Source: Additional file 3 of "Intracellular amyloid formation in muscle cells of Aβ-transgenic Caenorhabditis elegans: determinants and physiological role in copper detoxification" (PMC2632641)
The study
The authors use C. elegans that make the human amyloid β-peptide (Aβ 1–42) in body wall muscle cells, and control worms carrying the same vector without Aβ. They test what influences Aβ aggregation in muscle and how copper affects the worms.

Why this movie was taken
It is a representative recording from the thrashing assay, which measures movement in liquid. A single worm, grown from the egg on agar with 150 µM CuCl2 until 168 h (5-day-old adult), is placed in an 80 µl drop of M9 buffer, left for 2 min, then recorded; the assay recording lasts 1.5 min. A thrash is a change in the direction of bending at the mid body. The view is one grey-scale transmitted-light panel, with no fluorescent signal shown. Strain is unsure: the caption says control worms (CL2122), but the preceding file has the same caption, so this one may show the Aβ strain (CL2120). No clock or scale bar is printed; the frame interval is not stated.

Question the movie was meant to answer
How does a worm raised on copper move in liquid, and how often does its body change bending direction?

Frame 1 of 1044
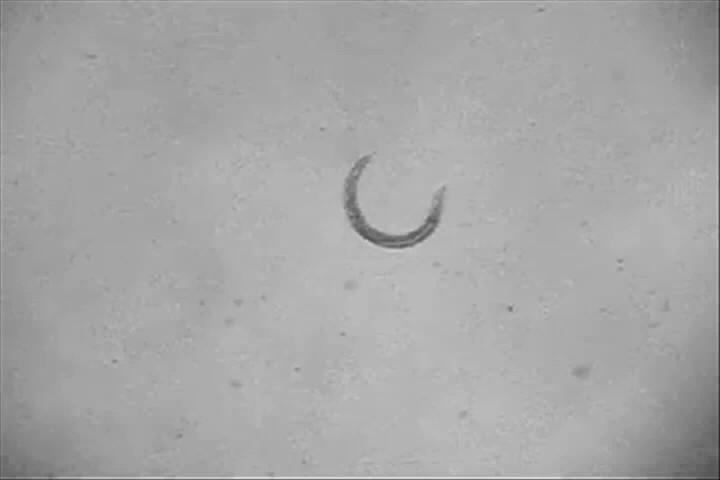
The system is a worm's locomotor machine: two dorsal and two ventral rows of body wall muscle, pulling on a flexible cuticle around a pressurised body cavity. In C. elegans generally, cholinergic motor neurons excite the muscle on one side while GABAergic neurons relax the opposite side, and stretch feedback along the body helps carry each bend from head to tail. In liquid, low resistance favours long, nearly whole-body C-shaped bends that flip from side to side, typically one to two full cycles per second in healthy young adults. Thrashing therefore tests nerve, synapse and muscle together, and could fall if copper or muscle Aβ impairs any of them. The strain here is uncertain, so slow movement alone could not be assigned to Aβ.

At the start, this adult holds one deep C-bend with both tapered ends drawn toward the same side, so muscle along the inner side is probably shortened and the outer side stretched. The body is smoothly curved, without a visible kink, and its dense mid-region is consistent with gut and gonad contents. A single frame cannot separate the peak of a thrash from a held coil or paralysis; reversal of the mid-body bend will decide.

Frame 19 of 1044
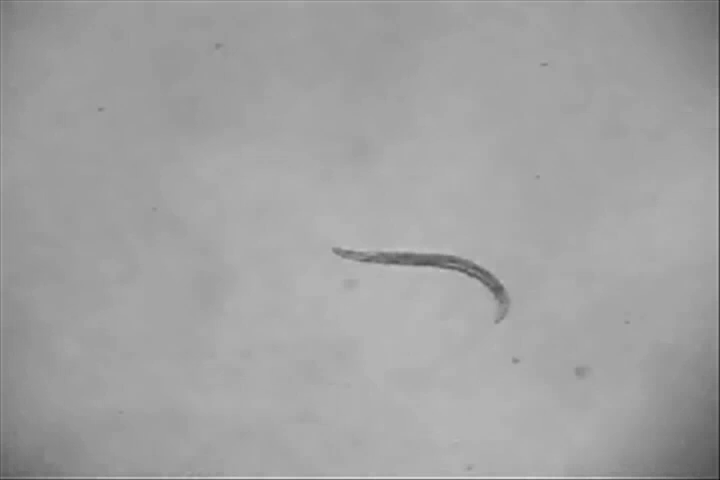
The worm's motor circuit is driving rhythmic swimming, so the opening C-bend was one phase of a thrash rather than a held coil or paralysis. The mid-body bends to the opposite side by frame 7, returns to the original side by frame 13, and has begun a third reversal by frame 16. Each new bend appears first at the blunter end, while the finely tapered end still carries the old bend, giving brief S-shapes. The blunter end is therefore probably the head, with the wave travelling toward the tail as in forward swimming. Underneath, muscle on the two sides is probably contracting alternately.

One cycle takes about 12 frames; if the file spans the full 1.5 min, that is roughly one cycle, or two thrashes, per second. Copper rearing has not abolished coordinated movement, though this stretch cannot show a subtler effect. The identical posture at frames 16 and 19, with drifting particles also stopped, may be repeated video frames rather than a pause.

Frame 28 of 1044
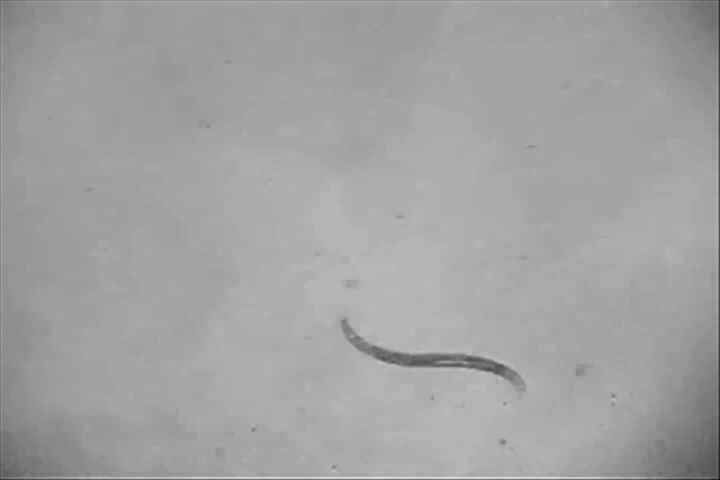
The worm's motor circuit runs on through another swimming cycle. The mid-body bends to one side by frame 21 and has reversed by frame 23, deepening into a whole-body bend by 25: one thrash. By frame 28 the leading end has already turned back while the rear holds the old curve, so the next thrash is starting. Motor neurons probably excite muscle on one side while relaxing the other, with each bend passed backward along the body.

The leading end bends the same way at frames 19 and 28, but the phase differs: at 19 the mid-body has already followed it, whereas at 28 it has not. The mid-body crossed to that side at about frame 16 and is only about to do so again, so the cycle is nearer 13 frames, a little longer than the first one. Most of the large displacement is shared with the suspended particles, so fluid or stage movement caused it. Relative to them, the worm gains about a twentieth of a body length toward the leading end, supporting forward swimming. Bending remains smooth and coordinated, without visible paralysis.

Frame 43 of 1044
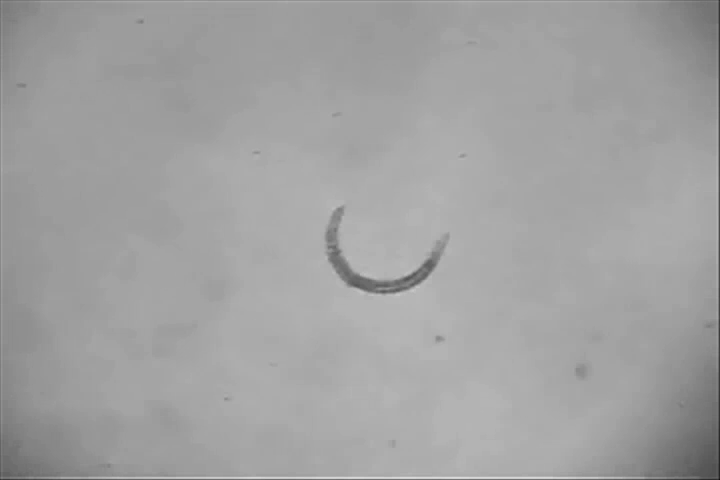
The worm's motor circuit completes two more alternating bends, so the swimming rhythm persists. The bend starting at the leading end at frame 28 reaches the mid-body by 31 and curves the whole animal by 33. At 35 that end has unbent while the rear still holds the curve. By 38 the mid-body has reversed, and at 41 the animal forms a deep C toward the opposite side. This makes two thrashes, both led by the probable head. Muscle on one side is probably relaxing as the opposing side takes over, segment by segment toward the tail.

The mid-body straightens through the same phase at about frames 22 and 36, giving a cycle near 13–14 frames, in line with the one before. Frame 43 repeats 41 down to the suspended particles, making a repeated video frame likelier than a held posture. Both sides still bend deeply, the C at 41 somewhat more so than the opposite bend at 33, with no sign of paralysis on either side.

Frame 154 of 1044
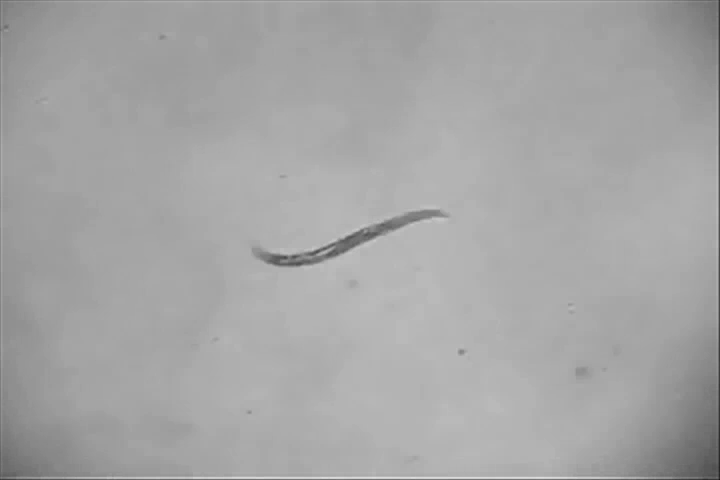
The worm's motor circuit breaks its steady stroke with two tight turns. The head curls in until it touches the body at about frames 65–67. By 89 it curls in again and winds inside a closed coil through 91–95, then passes across the rear of the body and emerges by 99 pointing a new way. The body axis swings by roughly 60° across the first turn and 80° across the second. The head leads and extended contraction along one side probably holds the curl, which fits the omega and delta turns that crawling C. elegans uses to reorient (PMC5030097). Neither coil lasts.

Even outside the coils the bends are unequal. The deep bends around 117 and 135 fall on the same side as the coils and reach about twice the curvature of the opposite bends between them. That side may be ventral, where such turns usually go in crawling worms, but the movie does not identify it.

The mid-body reverses eleven times in these 111 frames. The average cycle is therefore about 20 frames, because the curled phases last longest; by 139–153 it is back near 14. The worm gains about a quarter of a body length headward against the particles from 101 to 154. Curling alone does not show copper or Aβ toxicity, since the muscle contracts strongly and releases.

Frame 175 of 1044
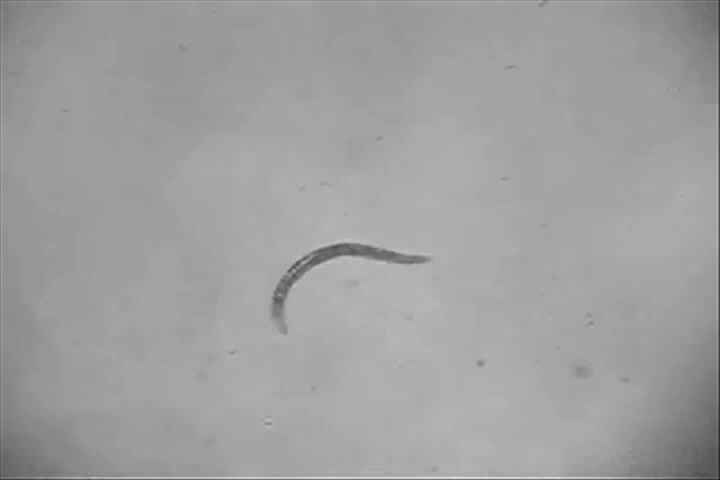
The worm's motor circuit drives forward swimming through nearly two cycles without a visible stall. The mid-body reverses three times: from the curve at frame 157 to the opposite arch at 161, back to a deep C by 168, then over again by 175. At 165, 171 and 175 the blunter end already carries the new bend while the tapered end keeps some of the old one, strengthening its identification as the head. Motor neurons probably switch excitation from one side to the other, with muscle further back following after a delay, so the mid-body straightens briefly at 171.

The mid-body straightens in the same direction at about frames 153 and 165, and again at 158 and 171, so one cycle takes about 13 frames. The stroke under way at 175 is slower, since the tail has not finished the arch seen at 161; a repeated video frame at 175 accounts for part of that. Between the similar S-shapes at 154 and 165, the worm advances roughly a tenth of a body length against drifting particles, as forward swimming predicts.

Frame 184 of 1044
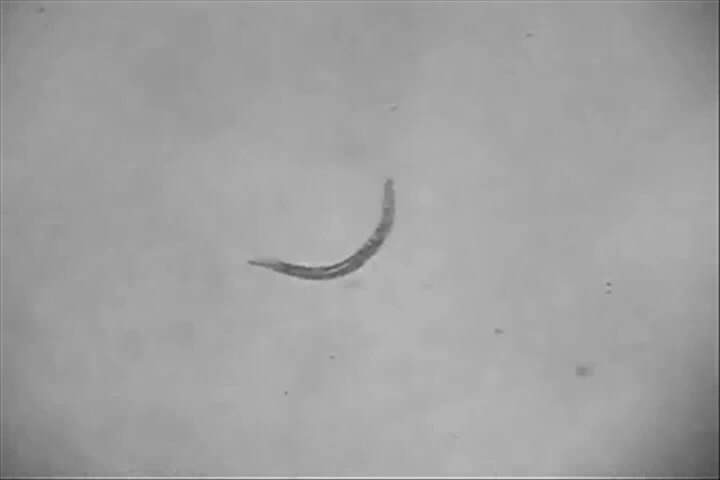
The worm's motor circuit completes the slow stroke under way at frame 175 and drives one full thrash. At 177 the rear finally curls in, making a deep C. By 179 the leading end has already turned the other way, and at 181 the body is an S with a nearly straight middle. The new bend reaches mid-body by 183 and spreads toward the rear by 184. Contraction is probably releasing on one side and building on the other, segment by segment from the leading end, as in forward swimming.

The mid-body crosses to the same side at about 165 and 181, 16 frames apart against the earlier 13, so the rhythm varies. The extra time lies in the deep bend of 171–181, part of which is a repeated video frame. Taper now looks less reliable for identifying the head, because the leading tip appears finer at 184; wave direction is the better guide. That tip is straightening, probably preparing the next reversal. The C at 177 is more sharply curved than the opposite bend at 184, the same imbalance seen earlier, but both sides contract and release, which argues against paralysis.

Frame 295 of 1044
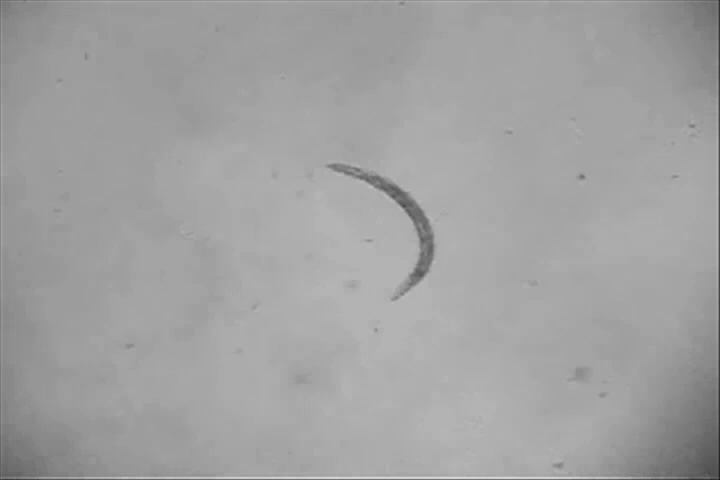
The worm's motor circuit holds a steady forward swim throughout this stretch, the most regular so far. The mid-body reverses sixteen times in 111 frames, a cycle of about 14 frames, and every bend starts at the head and reaches the tail a few frames later. At the S-shapes of 221 and 277, with nearly straight middles and oppositely curved ends, muscle on one side is probably relaxing as the opposing side takes over along the body. No closed coil or pause interrupts the strokes.

Bends to one side stay deeper: the mid-body curves about 30% more sharply in bends such as 258 than in opposite ones such as 239. The worm advances about 0.7 body length headward against the particles, and its axis swings by about 80° toward the deeper side. The unequal bending probably steers it round a gentle curve, although rotation of the drop could add to the swing. It is the same side that curled tightly at frames 65 and 91–97. Both sides still shorten and release at every stroke, so copper rearing has not disabled either, and the imbalance may be ordinary steering rather than weakness.

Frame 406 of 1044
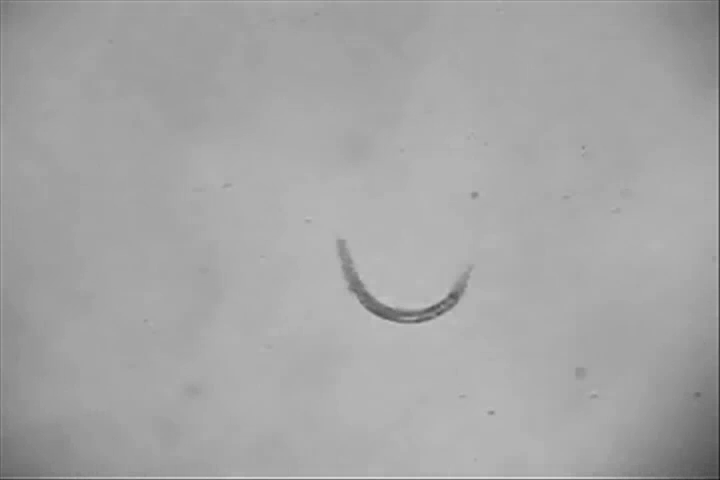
The worm's motor circuit keeps swimming forward, with thirteen mid-body reversals, but one stroke is held. Ordinary cycles take about 13–17 frames, each bend passing from head to tail; at 313 the head already bends the new way while the rest keeps the old curve.

The exception lies between about 345 and 365, when the mid-body stays curved to one side for 20 frames, nearly three times a normal half-stroke. The head begins to unbend at 353–355, as if starting the next stroke, then curls back to the same side and tightens the body into a near-circle at 359–361 before the reversal finally passes. This is probably a partial turn: excitation on one side is renewed before the opposing muscle takes over. It falls on the side that already bends more deeply, and stops short of the closed coils seen at 91–97.

Mid-body bends on that side remain about 30% sharper on average, while the opposite side is regular. The worm gains about 0.6 body length headward and keeps curving gently toward the deeper side. Swimming resumes at once after the held bend, with no sign of fatigue.

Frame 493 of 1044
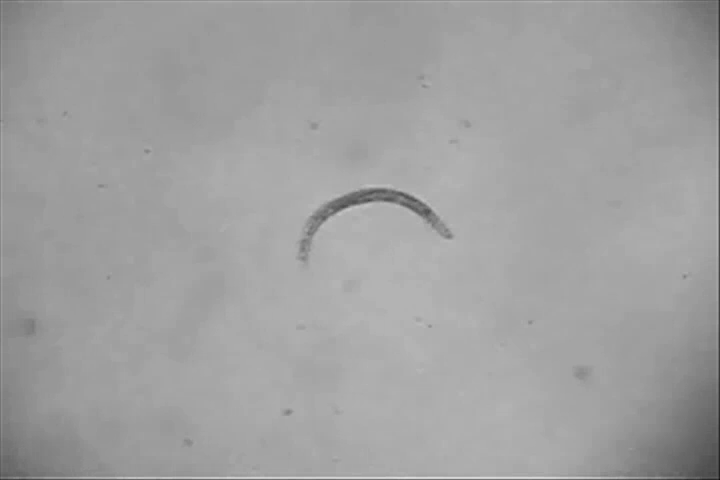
The worm swims forward steadily. The mid-body reverses eleven times between frames 406 and 493, giving a cycle of about 15 frames, and each bend travels from head to tail. The likeness of the mid-body at 406, 421, 435 and 479 is not a held bend: in each gap the body swings to the opposite side and back. At 421 the head is already unbending while the rear holds the curve, and at 479 the opposite bend remains only at the tail, where a forward wave arrives last.

Relative to the drifting particles the worm advances about 0.6 body length headward, close to a tenth of a body length per cycle. Such a small gain per stroke fits bends that involve most of the body at once and so push little fluid backward, though the particles may lie at other depths.

Bends on the two sides are now nearly equal in depth, and the body axis swings less than before. This supports the idea that unequal bending had been steering the worm, rather than one side being permanently weak. Motor neurons are probably alternating contraction evenly between sides; neither copper paralysis nor fatigue is evident.

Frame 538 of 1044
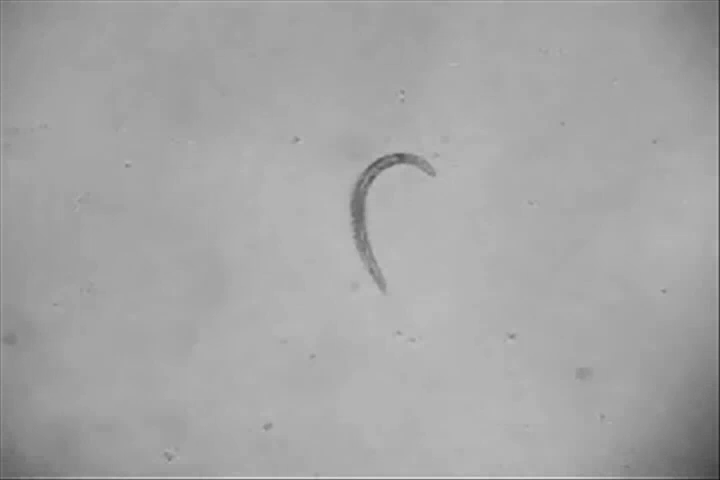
The worm's motor circuit drives six thrashes in these 45 frames, three full cycles of about 15 frames. The mid-body's arch at frame 493 gives way almost at once, arches shallowly again and has reversed into a U by 508; it arches by 523, reverses by 531 and returns to a deep C on the arch side by 538. Muscle on the two sides is probably contracting alternately.

The strokes are not equal. The bend at 525–531 lasts about 11 frames and tightens to nearly twice the curvature of a usual stroke, with the head curling round toward the rear before it swings out again. It falls on the side that made the earlier coils, so it is probably a deep turning stroke, and the body axis swings by about 30° toward it afterwards.

At 515 the body is an S, with the head already in the next arch and the tail still in the old curve. By 523 that arch remains at the tail, as a wave travelling rearward requires. The worm gains roughly a sixth of a body length headward against the particles, confirming forward swimming. Copper rearing has produced no visible stall by mid-recording.

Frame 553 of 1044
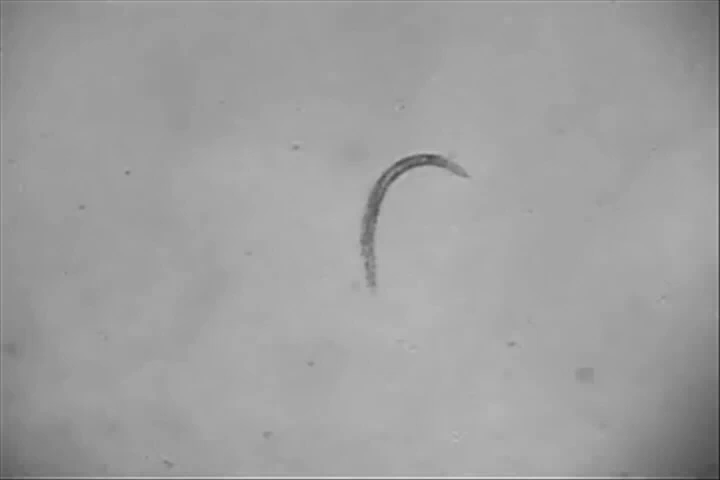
The worm's motor circuit completes two more thrashes, and the bending wave can now be followed directly from one end to the other. From the deep C at frame 538, the leading end swings outward by 541 while the trailing end stays curled. The mid-body has flipped by 543, and the opposite C is full by 545. The same end starts the return bend at 548, and the mid-body has followed by 551. This order supports forward swimming, with that end as the head. Underneath, muscle on one side is probably relaxing while the opposing side contracts, with each body region lagging the one ahead.

The opposite handover S-shapes at 541 and 548 lie seven frames apart, giving a cycle near 14, which supports the indirect estimate of 15. If the file spans the full 1.5 min, that is about 1.6–1.7 thrashes per second. Frame 553 repeats 551 down to the particles, so it is probably a duplicate, not a pause. Both sides still bend deeply and recover quickly, so no gross copper-related weakness is visible.

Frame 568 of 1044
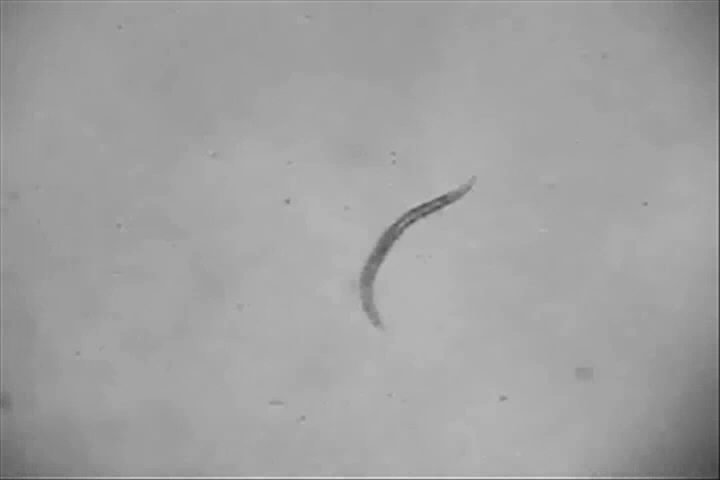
The worm's motor circuit completes two more thrashes and starts a third, all led by the same end, so forward swimming continues. The head end straightens out of the old arch by frame 555 while the tail still holds it, and the mid-body is fully reversed by 558. The head then bends back at 561, the mid-body follows by 563, and the arch is full by 565. By 568 the head is unbending again. Muscle is probably contracting on alternating sides in a head-to-tail sequence, with inhibition relaxing the opposing side so each bend can be released.

The posture at 568 is slightly earlier in phase than that at 555, so the cycle is a little over 13 frames, supporting about 14. The worm also gains roughly a tenth of a body length headward against a drifting particle. The paler leading tip ahead of the denser trunk fits a pharynx in front of the gut. The stroke stays regular and two-sided, with no visible weakening.

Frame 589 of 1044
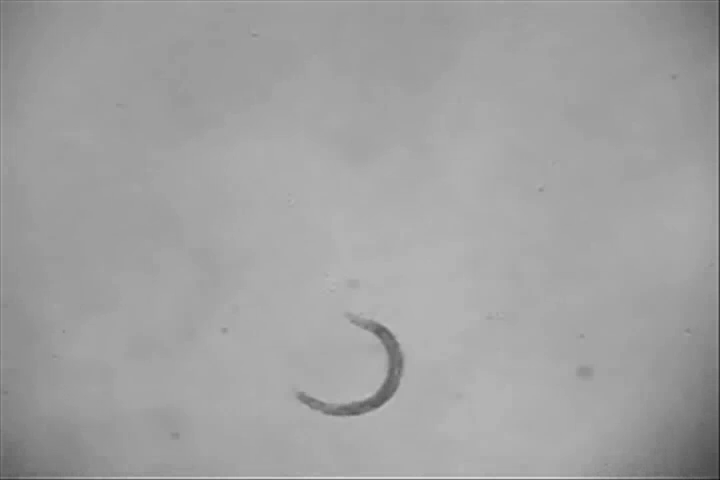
The worm's motor circuit drives three more thrashes in 21 frames, all started by the same end, so forward swimming continues at a steady pace. The head that was unbending at frame 568 has swung across by 571, taking the mid-body with it while the tail lags. At 575 the head already turns back as the rear still holds the old curve, and the mid-body has reversed by 579. The third reversal has passed mid-body by 585 and becomes a deep whole-body C at 589. Muscle is probably contracting on alternating sides with a delay toward the tail, so one bend releases as the next forms.

The matching handovers at 571 and 585 are 14 frames apart, supporting that cycle and, if the file spans 1.5 min, roughly 1.7 thrashes per second. Most displacement is shared with the particles; relative to them the worm gains only about a tenth of a body length headward. Both sides still bend strongly, though without an untreated worm this cannot exclude mild slowing by copper.

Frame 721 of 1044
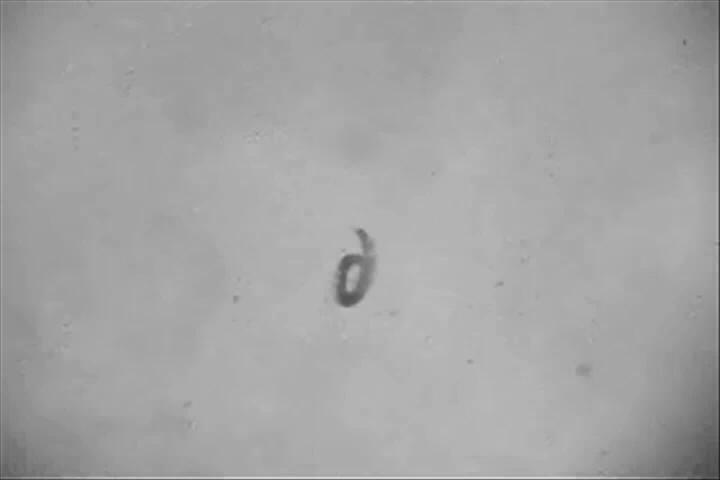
The worm leaves steady swimming for slow, deep turning. Between frames 589 and 721 the clear mid-body reversals fall to seven, where the earlier rhythm would give about eighteen, and from 611 to 704 a cycle lasts about 31 frames, twice as long as before. Few video frames repeat here, so the slowing is real. The bend forming at 589 tightens until the head meets the body in a closed loop at 603–605. Deep curls follow on the same side at 621–625 and 657, with long, milder bends to the other side at 633–645 and 669–673.

The clearest turn comes at 683–699. The head curls inside the body, passes across the tail by 693–695 and leads the worm out with its axis swung by about 140°. In crawling worms this fits an omega or delta turn (PMC5030097), in which tyramine acting on GABAergic head motor neurons allows the deep head bend (PMC6062986); whether that circuit acts here is unknown.

From 709 the body shortens in view and blurs, and by 713–721 it forms another loop with one end projecting. It has probably tilted or rolled out of the plane. Waves still run from head to tail where they can be followed, so this is a change of behaviour rather than paralysis; nothing here shows whether copper or Aβ causes it.

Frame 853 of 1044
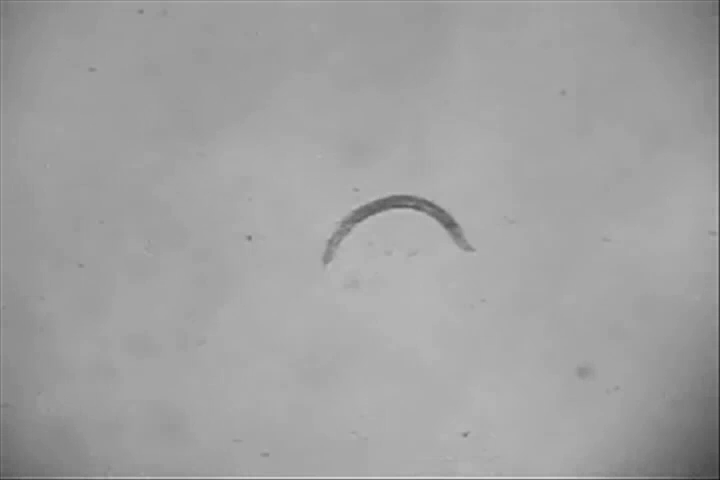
The worm releases the loop seen at frame 721, makes further tight turns, then returns to faster strokes. The loop is opening by 729. At 735–741 the head hooks one way, and by 747 it hooks the other, so the nearly straight body at 743–745 is a handover between bends. The body still looks up to a quarter short until about 755, which means it remains tilted out of the viewing plane.

The head then curls in, winds inside a closed coil at 759–769, crosses over the body and leads out by 773–777 with the axis swung by about 140°. This strongly supports omega-like turning. A second deep bend to the same side nearly closes the body at 789–793. Unlike the deepest curls up to 699, these curve toward the opposite side in the image, so the worm has probably rolled over; swimming worms can flip over (PMC12593005). It could instead have turned through its other side.

From 795 the mid-body reverses six more times by 853, with cycles of about 19 frames. Two deep curls, at 821–825 and 839–843, are on the original side and each releases. Copper rearing has not prevented strong contraction, relaxation or recovery from coiling.

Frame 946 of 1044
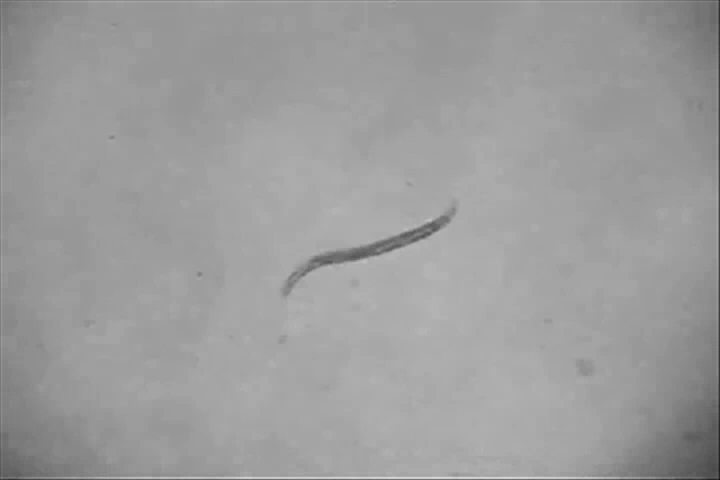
The worm is back to steady forward swimming after its turns. The mid-body reverses thirteen times between frames 853 and 946, with a cycle of about 15 frames, and every bend travels from head to tail; no coil interrupts the sequence. At 915 and 946 the head already carries the new bend while the tail keeps the old one. The same-side arch at 884, 899 and 915 is not held, because a full opposite stroke falls in each gap.

The worm gains about 0.7 body length headward against the drifting particles, a little over a tenth of a body length per cycle, as in its earlier steady swimming. Bends to the side of the original coils are again about 20% sharper than the opposite ones.

The cycle matches that of frames 406–493 almost exactly, so the slow, deep turning that intervened was reversible and was not the start of a decline. If the file spans 1.5 min, this is about 1.5 thrashes per second. Opposing muscles are therefore probably still alternating fully late in the recording, without clear fatigue, though without a matched untreated worm mild copper-related slowing cannot be judged.

